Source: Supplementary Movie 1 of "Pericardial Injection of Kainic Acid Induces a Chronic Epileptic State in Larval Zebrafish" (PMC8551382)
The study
The authors inject kainic acid (KA), a glutamate receptor agonist, into the pericardium of zebrafish larvae (nacre background) at 3 days post fertilization, and examine the brain, behaviour and brain electrical activity over the next 4 days. Controls receive vehicle.

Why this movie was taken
It is one of several recordings of locomotor behaviour in injected larvae. By its number it should show a KA-injected larva (working dose 5 mg/kg); another movie shows a vehicle control. One larva is in a glass well of embryo medium (inner diameter 7 mm, depth 2 mm), filmed in greyscale through a stereomicroscope. There is no fluorescent marker. The methods give 20 s of filming, 100 ms exposure and a 200 ms interval; how these map onto the file's 304 frames is unclear. The exact day after injection is not stated. No clock or scale bar is visible in the frames supplied.

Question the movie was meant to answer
How does the larva hold itself and move, including body, tail and fins, during the recording?

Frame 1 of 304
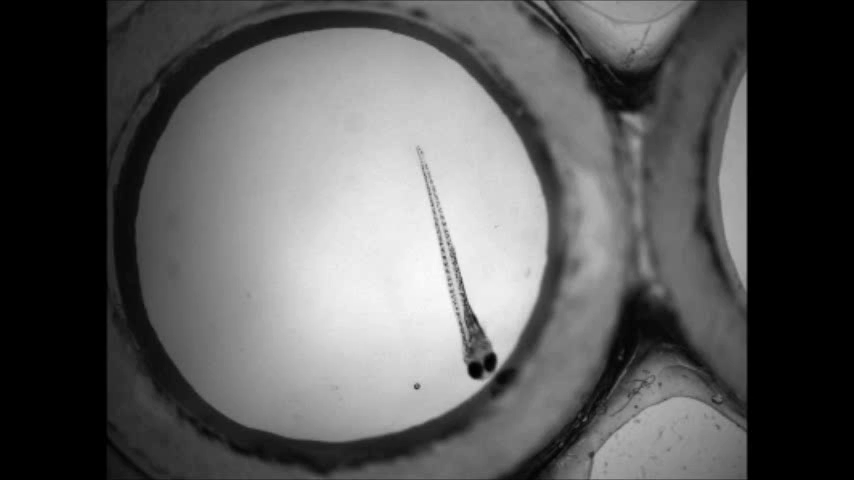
The system is a young zebrafish larva and the circuit that moves it. Hindbrain reticulospinal neurons drive spinal networks, whose excitatory interneurons release glutamate onto motor neurons while glycinergic commissural neurons silence the opposite side, so trunk muscle contracts in alternating waves. In healthy larvae this produces short swim bouts separated by rests, with pectoral fins beating during slow swimming and vestibular reflexes keeping the back upward. Kainic acid activates AMPA and kainate receptors, so an injected dose can overexcite these circuits and injure neurons. The recording asks what posture and movement remain afterwards.

At this moment the larva holds its trunk and tail almost straight, with its snout close to the well wall, so no bend of a swim stroke or sustained one-sided contraction is present. Both heavily pigmented eyes are visible, but the darker visceral region bulges to one side of the trunk, suggesting that the body is partly rolled rather than squarely upright. Nacre fish lack melanophores, so the dark trunk speckles are probably iridophores blocking transmitted light. The pectoral fins cannot be made out, perhaps because they are folded or transparent. One frame cannot separate normal rest from KA-induced inactivity, or show whether the roll persists.

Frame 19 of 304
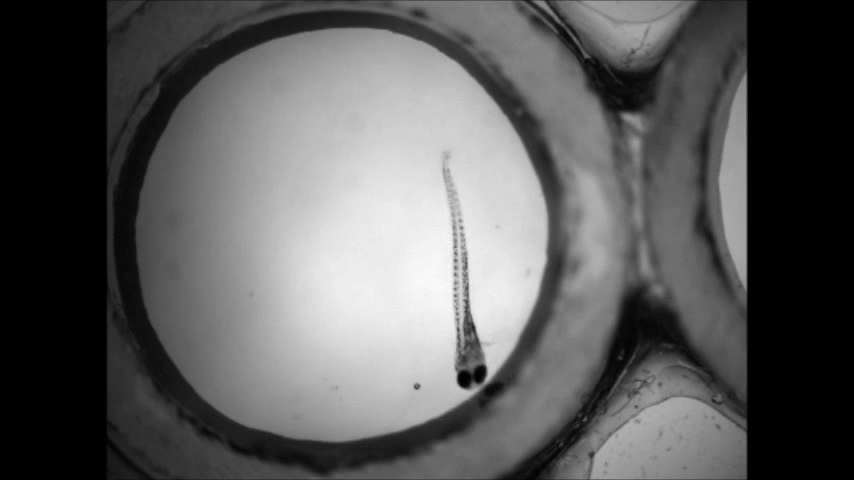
The larva breaks its rest and starts a gentle swim, so its motor circuit can still drive muscle. After lying still through about the first half of the interval, the larva bends its caudal trunk while the rostral trunk stays nearly straight, and the tail tip curves away from the wall in each of three successive exposures, about 0.2 s apart. The tip smears in the later two, so it moves during an exposure, but the beat rate is not resolved. A pectoral fin extends on the wall-facing side with the first bend, so it was probably folded before; its partner is not clear. In healthy larvae the fin opposite the tail bend extends during slow swimming (PMC3281131), and this pairing fits that rule.

Caudal bending with fin extension fits slow swimming, which in healthy larvae relies on weakly driven, slow motor neurons. The snout shifts only slightly along the wall while the body pivots, probably because the wall blocks forward thrust. The larva shows no whole-body contraction or whirling, so nothing here requires a seizure. The visceral bulge remains toward the same side, consistent with a persistent partial roll and perhaps weak balance control.

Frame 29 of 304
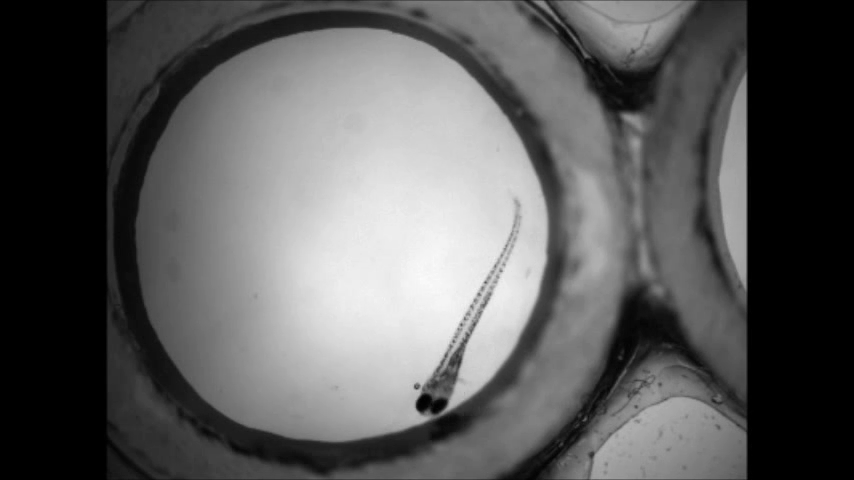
The larva keeps swimming gently and now gains a little ground. Its snout slides along the wall by about a fifth of a body length, and its body turns roughly 30°, bringing its heading closer to the line of the wall. The wall probably guides this turn, although biased tail bending could contribute. The caudal tail curves first to one side, then the other, then back, so muscle on both sides is still being recruited in turn, as expected if crossed glycinergic inhibition is working.

The tail outline stays fairly sharp although each exposure should last 100 ms, whereas another larva filmed for the same study smears its tail into a fan when it swims hard. These bends are therefore probably slow or briefly held, unlike the 20 Hz or faster beating of typical healthy larval swimming; images 0.2 s apart cannot give the beat rate itself.

The wall-side pectoral fin stays extended; its partner remains unclear. The viscera still bulge toward the wall, so the partial roll persists during movement, but wall contact could contribute as well as weak balance control.

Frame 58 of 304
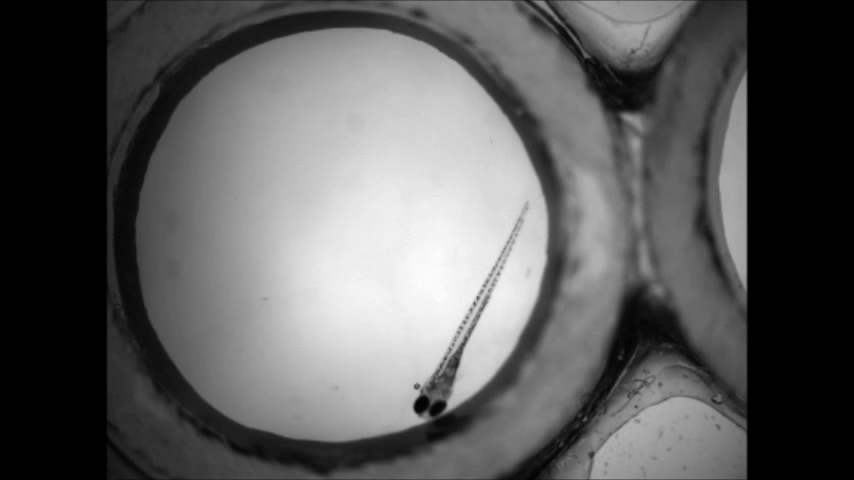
The larva ends this swim and returns to rest. Its tail straightens early in the interval and then stays still for almost 2 s, so the rhythmic drive to trunk motor neurons has fallen below what is needed to bend the body. The tail relaxes to the midline rather than locking to one side, and no twitch interrupts the rest. That resembles the end of an ordinary bout more than tonic contraction or convulsion, though seizure-like brain activity without movement cannot be excluded.

The wall-side pectoral fin outlasts the tail by more than a second: it remains extended while the trunk is straight, sweeps slowly back, then can hardly be made out beside the body. Fin and trunk muscles have separate motor neuron pools, and this slow folding is unlike the roughly 30 Hz fin beat of healthy larvae (PMC4097112); the fin may be braking or propping the larva.

As the swim ends, the pigment rows along the trunk draw closer together by about a tenth, so the back turns slightly upward, and this gain holds while the fin folds. The viscera still bulge toward the wall, so the roll is reduced but not corrected. Wall support and weak righting reflexes both remain possible.

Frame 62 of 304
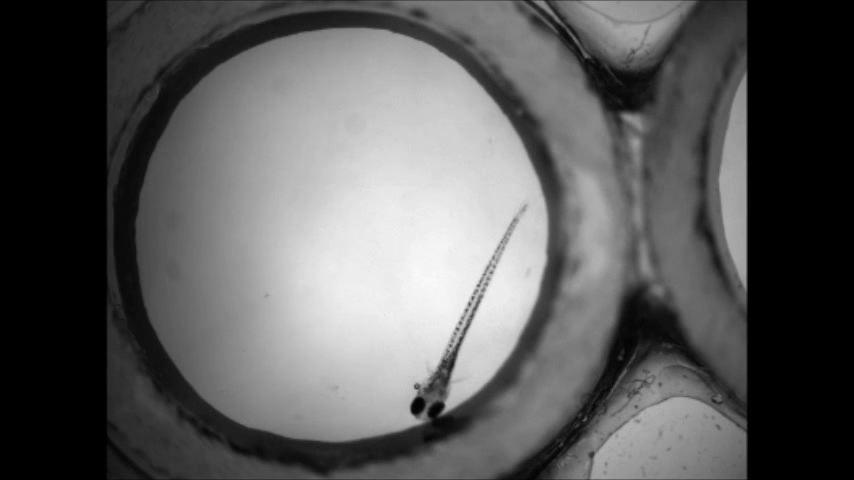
The larva rests, then starts another movement with both pectoral fins. For most of the interval its body is still. In the latest frame, fins stand out on both sides of the rostral trunk, so motor neurons to both fins can still drive their muscles; the partner fin was unclear before. Healthy larvae also commonly spread both fins together as a slow swim begins (PMC4097112). The trunk shifts slightly behind the head and the tail curves gently, while the snout barely moves, consistent with the start of a weak swim or a postural adjustment rather than a convulsion.

The roll also seems to lessen: the visceral bulge toward the wall narrows, the pigment rows draw together and the eyes sit slightly farther apart, as expected if the back turns upward. In healthy larvae, vestibular signals correct roll mainly through a slight body bend near the swim bladder, with at most a partial contribution from the fins (PMC10006170), so some righting ability may remain. The roll is therefore less fixed than I suggested, but one frame cannot show whether this correction lasts or is just part of the stroke.

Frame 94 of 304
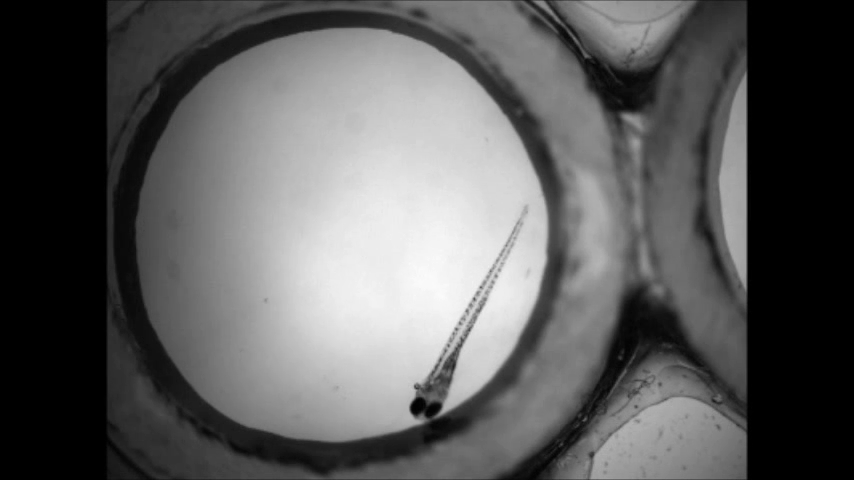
The larva makes one more weak tail stroke, then stops and sinks back into its roll, so the righting seen a moment ago did not last. Both fins first retract and the trunk straightens. About 0.2 s later the caudal tail bends toward the wall with a blurred tip, and both fins show again as short projections; the next exposure shows the trunk straight. The two-fin movement thus belonged to a short, weak swim attempt that moved the snout only about 1% of a body length.

Over the following 1.4 s the wall-side fin fades from view while the viscera gradually bulge toward the wall again, the eyes draw closer together and the pigment rows along the trunk spread apart by about a fifth. The larva then holds this rolled posture.

The roll returns slowly as the fin folds and without visible bending, which fits passive tipping better than a muscle-driven twist. Active fin and trunk strokes probably turned the back upward, and the larva lost that correction when motor drive fell. Healthy larvae are probably also unstable in roll, but a vestibular body-bend reflex counters it (PMC10006170). The uncorrected tilt may reflect weak vestibular drive or poor buoyancy, or the wall may be propping the larva up.

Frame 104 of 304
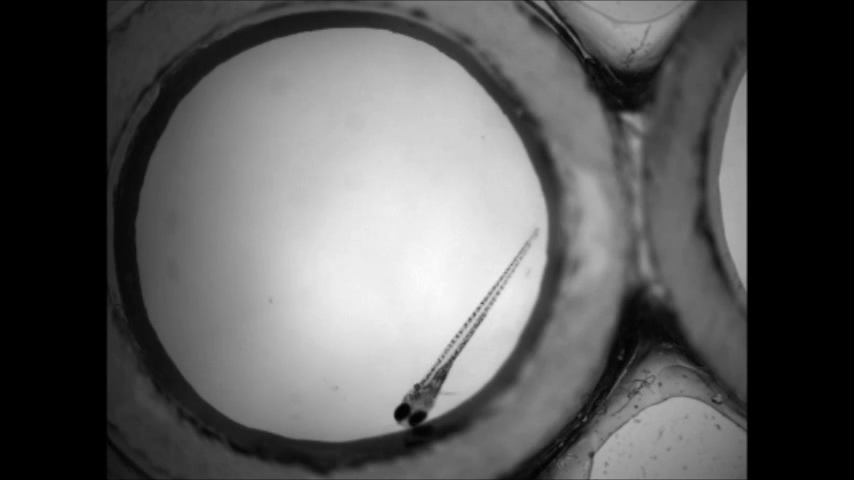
The larva begins moving again, this time using its wall-side pectoral fin with little visible trunk drive. The fin extends early, swings to a different angle where it is only faintly visible, then extends again, while the trunk and tail stay nearly straight. The body turns by about 8° in small steps with pauses between them. The snout slides along the wall away from the extended fin by about 7% of a body length, and the tail swings toward the wall.

A backward push from one fin would turn the head in this direction, so the fin may drive or assist the turn, with the wall guiding the snout. However, removing the pectoral fins does not change thrust or stability in healthy slow-swimming larvae (PMC4097112), and brief tail beats could fall in the gaps between exposures. Healthy fins usually alternate during slow swimming; here the partner fin is not clearly visible, so one-sided motor drive cannot be separated from a fin hidden by the tilt.

The viscera still bulge toward the wall, but less: the pigment rows draw together by about a tenth and the eyes move slightly apart. Movement with only one visible fin thus accompanies a partial turn of the back upward.

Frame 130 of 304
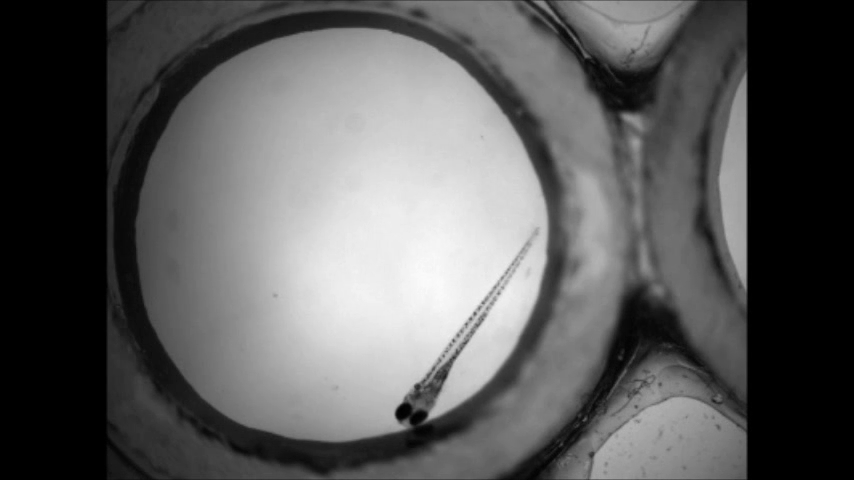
The larva folds its wall-side pectoral fin and goes quiet, so the turning stops as fin motor drive falls. The fin is extended at first, then fainter and swept back toward the body over about a second, then no longer visible; the trunk and tail stay straight, with no stroke or twitch. The turn stops as the fin starts to fold, which supports the fin's role without excluding unseen tail beats. The head shifts by only a sliver, and a particle in the water drifts too, so this need not be active movement.

The viscera still bulge toward the wall. The roll holds steady while the fin remains visible; once the fin has folded, the pigment rows spread slightly and the eyes draw closer, so the body tips a little further. The extended fin may therefore help prop the body, although deeper tilt could also hide the fin. No visible fin or trunk response corrects the tilt, which fits weak vestibular righting but does not prove it. Such a pause also occurs between healthy bouts, so stillness alone does not show a KA effect.

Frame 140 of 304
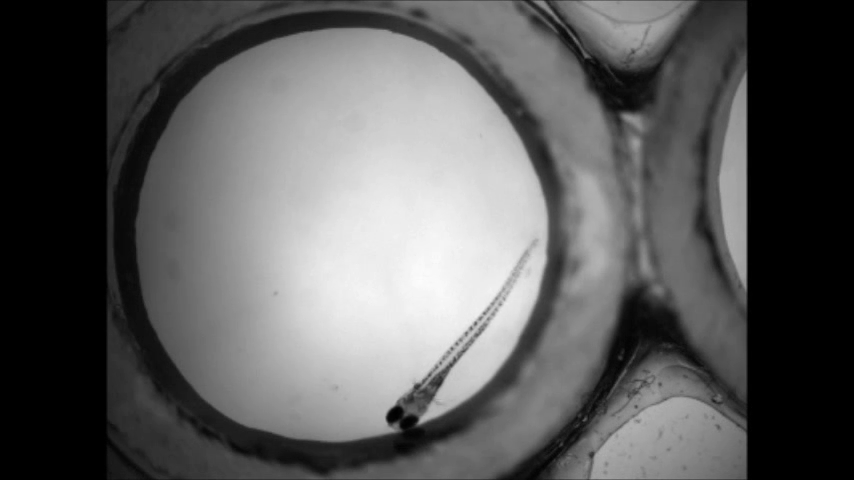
The larva ends its rest by moving the wall-side pectoral fin first and adding trunk drive afterwards. After an early still period, the fin emerges faintly beside the body and then stands out clearly while the trunk and tail remain straight. Only in the latest frame does the trunk form a shallow S, with a slightly blurred tail tip, as the body slides forward along the wall by roughly a twentieth of its length. The partner fin may be just emerging on the other side, but it is too faint to be sure.

This order suggests that fin motor neurons became active before trunk drive was strong enough to bend the body, although a brief tail beat could fall between sampled frames. The shallow bend and small advance fit a weak swim, with no sign of convulsive contraction. The viscera still bulge toward the wall and the eyes stay close together, so this movement has not yet corrected the roll.

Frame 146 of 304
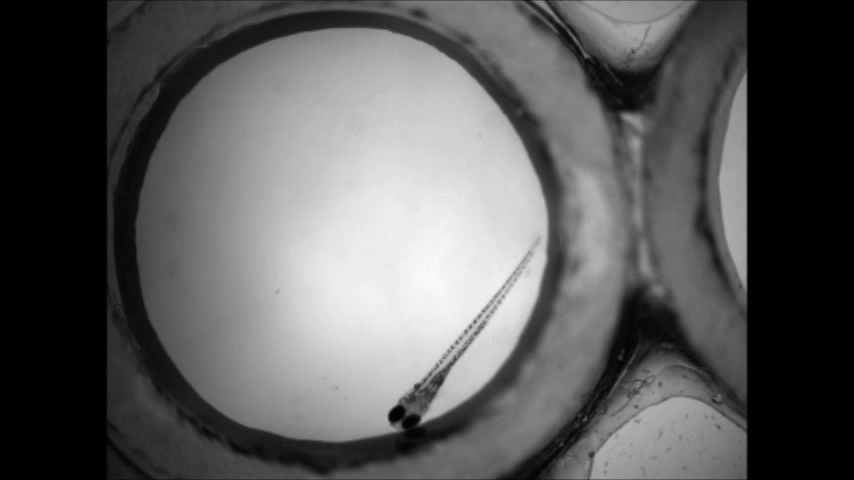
The larva's weak trunk movement ends almost as soon as it began, and the fin again outlasts it. The shallow S is caught in only a single exposure; by the next, 0.2 s later, the trunk and tail are straight and stay so. I called this a weak swim; it now looks more like a single stroke or a bout too brief to resolve, since no opposite bend or further advance follows, though a fast beat could fall between exposures.

The wall-side pectoral fin remains faintly out at a more swept-back angle after the trunk relaxes, then nearly disappears, probably by folding. This supports fin motor drive being controlled partly separately from trunk drive. The partner fin is never convincingly extended, and the viscera still bulge toward the wall, so the roll stays largely uncorrected. Once the stroke ends, the larva begins to slip backward along the wall without any visible bend, so it gives up a little of the ground it had gained.

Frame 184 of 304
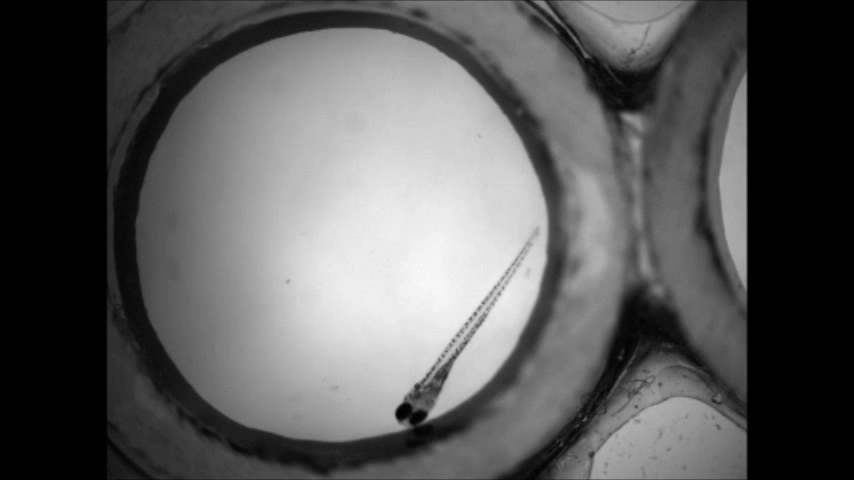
The larva stays at rest and settles back toward its earlier position, in what looks like its longest quiet stretch so far, about 2.5 s. The wall-side pectoral fin has folded, the partner fin does not appear, and trunk and tail stay straight. Drive to both motor pools therefore stays too weak for visible movement, with no sign of twitching or one-sided contraction, although brain activity cannot be judged from this.

The larva slides backward along the wall and pivots by about 3°, almost exactly regaining the position and heading it held before the last stroke. The slide slows smoothly, with a time constant near 1 s, while a free particle drifts past at a roughly steady pace. Passive recoil or settling of the body against the wall therefore explains it better than water flow alone. The last weak stroke gained no lasting ground.

The viscera still bulge toward the wall, and the pigment rows spread slightly as the body settles, so the roll deepens a little. The larva makes no visible righting response, consistent with weak vestibular correction or support from the wall.

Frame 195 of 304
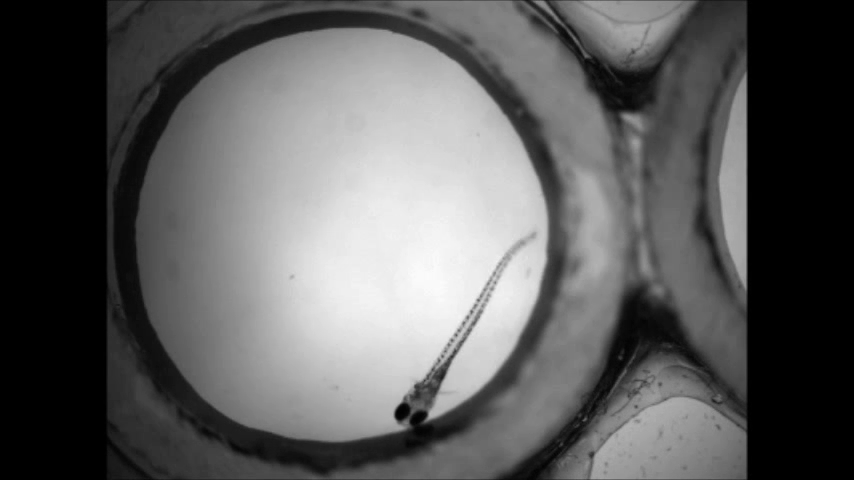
The larva ends its long rest in the same order as before: the wall-side pectoral fin moves first and trunk drive follows. The fin swings out while trunk and tail are still straight. One exposure later, about 0.2 s, a shallow S has formed, and in the latest exposure the caudal tail bends more sharply toward the wall, with a blurred tip. This repeat strengthens the idea that fin motor neurons start before trunk drive becomes visible, perhaps because a weak descending command reaches their threshold sooner.

The bend grows and concentrates caudally, which fits the start of slow swimming better than the isolated bend seen earlier. The snout barely moves, probably because the wall blocks thrust.

The partner fin appears as a faint projection when the trunk bends, distinct from a speck of debris resting beside it. The visceral bulge also narrows, the pigment rows draw together by nearly a fifth and the eyes sit farther apart, so the back turns partly upward, as in the earlier two-fin movement. Whether it lasts is not yet clear.

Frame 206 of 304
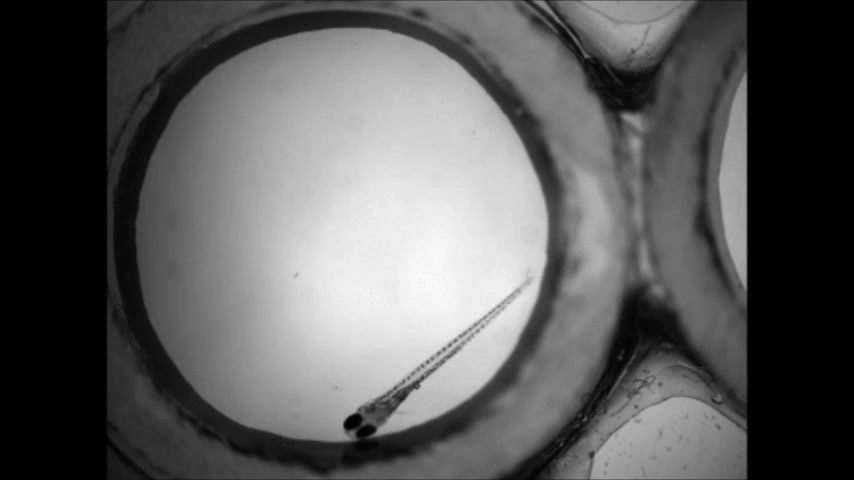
The larva turns the start seen in the last note into a real swim, the clearest since early in the recording. The caudal tail bends toward the wall, then away, then toward it again before straightening, so trunk muscle is still recruited on alternating sides. This again fits working crossed inhibition, although exposures 0.2 s apart hide the true beat rate. The snout slides along the wall by a little over a fifth of the body length and the body turns roughly 15-20°, with the wall probably steering the forward thrust.

The wall-side pectoral fin stays out and changes angle, and remains faintly extended once the tail is straight, so fin drive again seems to outlast trunk drive. The partner fin shows only as a small projection early on, then is lost.

The partial righting is only partly kept: as the swim ends the pigment rows are a little wider apart than at its start, though still closer than during the preceding rest. The viscera still bulge toward the wall. Swimming therefore lessens the roll without restoring an upright posture. A small round speck that has lain still on the well since the beginning now sits beside the vent only because the larva has slid past it.

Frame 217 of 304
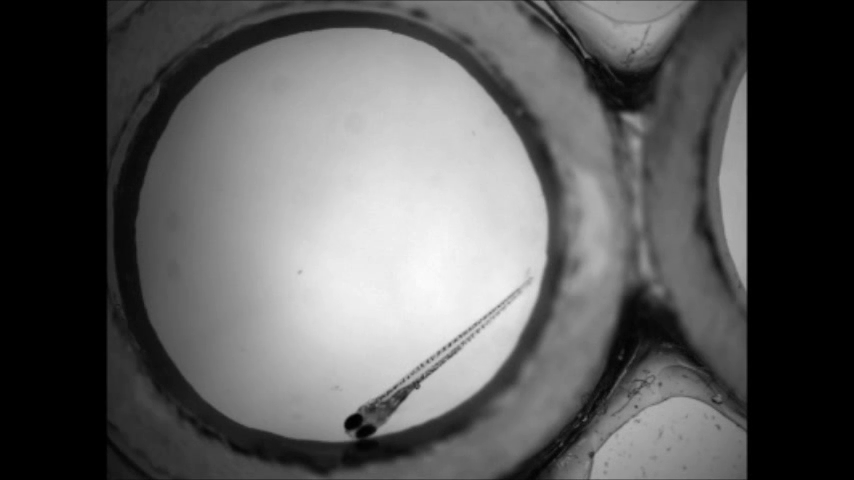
The larva returns to rest, and its fin drive switches off last. The wall-side pectoral fin is faintly extended at the start, then can no longer be made out beside the body, so it has probably folded. Trunk and tail are already straight and stay so. This repeats the earlier pattern in which fin activity outlasts the trunk stroke, and no twitch or one-sided contraction follows the swim.

The larva stays rolled, with the viscera bulging toward the wall and the eyes close together, and makes no visible righting movement. The pigment rows hold their spacing while the fin is still faintly visible, then begin to spread very slightly, so the body may be starting to tip again as the fin folds. Its position hardly changes while a free particle drifts slightly, so any tiny shift needs no muscle activity.

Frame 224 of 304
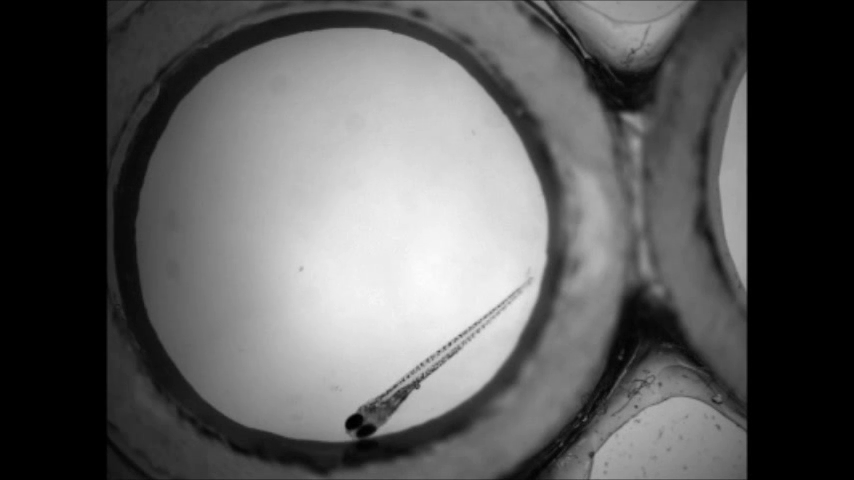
The larva simply stays at rest: trunk and tail remain straight, neither pectoral fin can be made out, and no twitch or one-sided contraction appears. Drive to the fin and trunk motor pools therefore stays too weak for visible movement. The head shifts by no more than the drifting particle does, so that needs no muscle activity.

The roll deepens a little: the viscera still bulge toward the wall, the pigment rows spread and the eyes draw slightly closer. This creeping change without visible bending again suggests passive tipping under weight, buoyancy and probably wall contact, without a visible righting response. The interval is too short to tell a normal pause between bouts from reduced drive after KA.

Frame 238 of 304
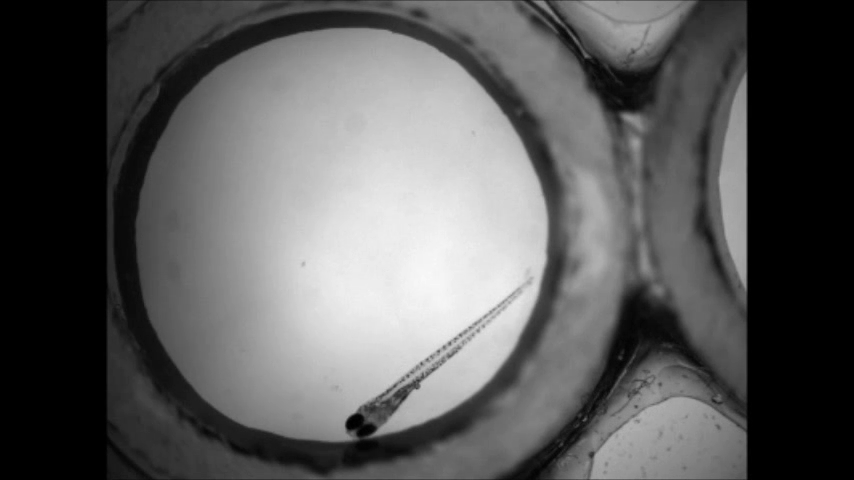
The larva stays at rest, with trunk and tail straight, no pectoral fin in view and no twitch or sustained bend. Motor drive therefore remains too weak to move it visibly. This quiet spell has now lasted about 2 s, approaching the long rest earlier in the recording, which ended in a normal-looking start with fin first and trunk second. Stillness here thus need not mean that the motor circuit has failed.

The larva still tips slightly further at first, its pigment rows spreading by about 5%, then holds its roll with the viscera toward the wall and the eyes close together. A free particle keeps drifting while the larva stays almost exactly in place, so contact with the wall, or perhaps the well floor, probably anchors it. Such support could let the tilt settle and hold without muscle effort, so the missing righting response still cannot be assigned to weak vestibular drive alone.

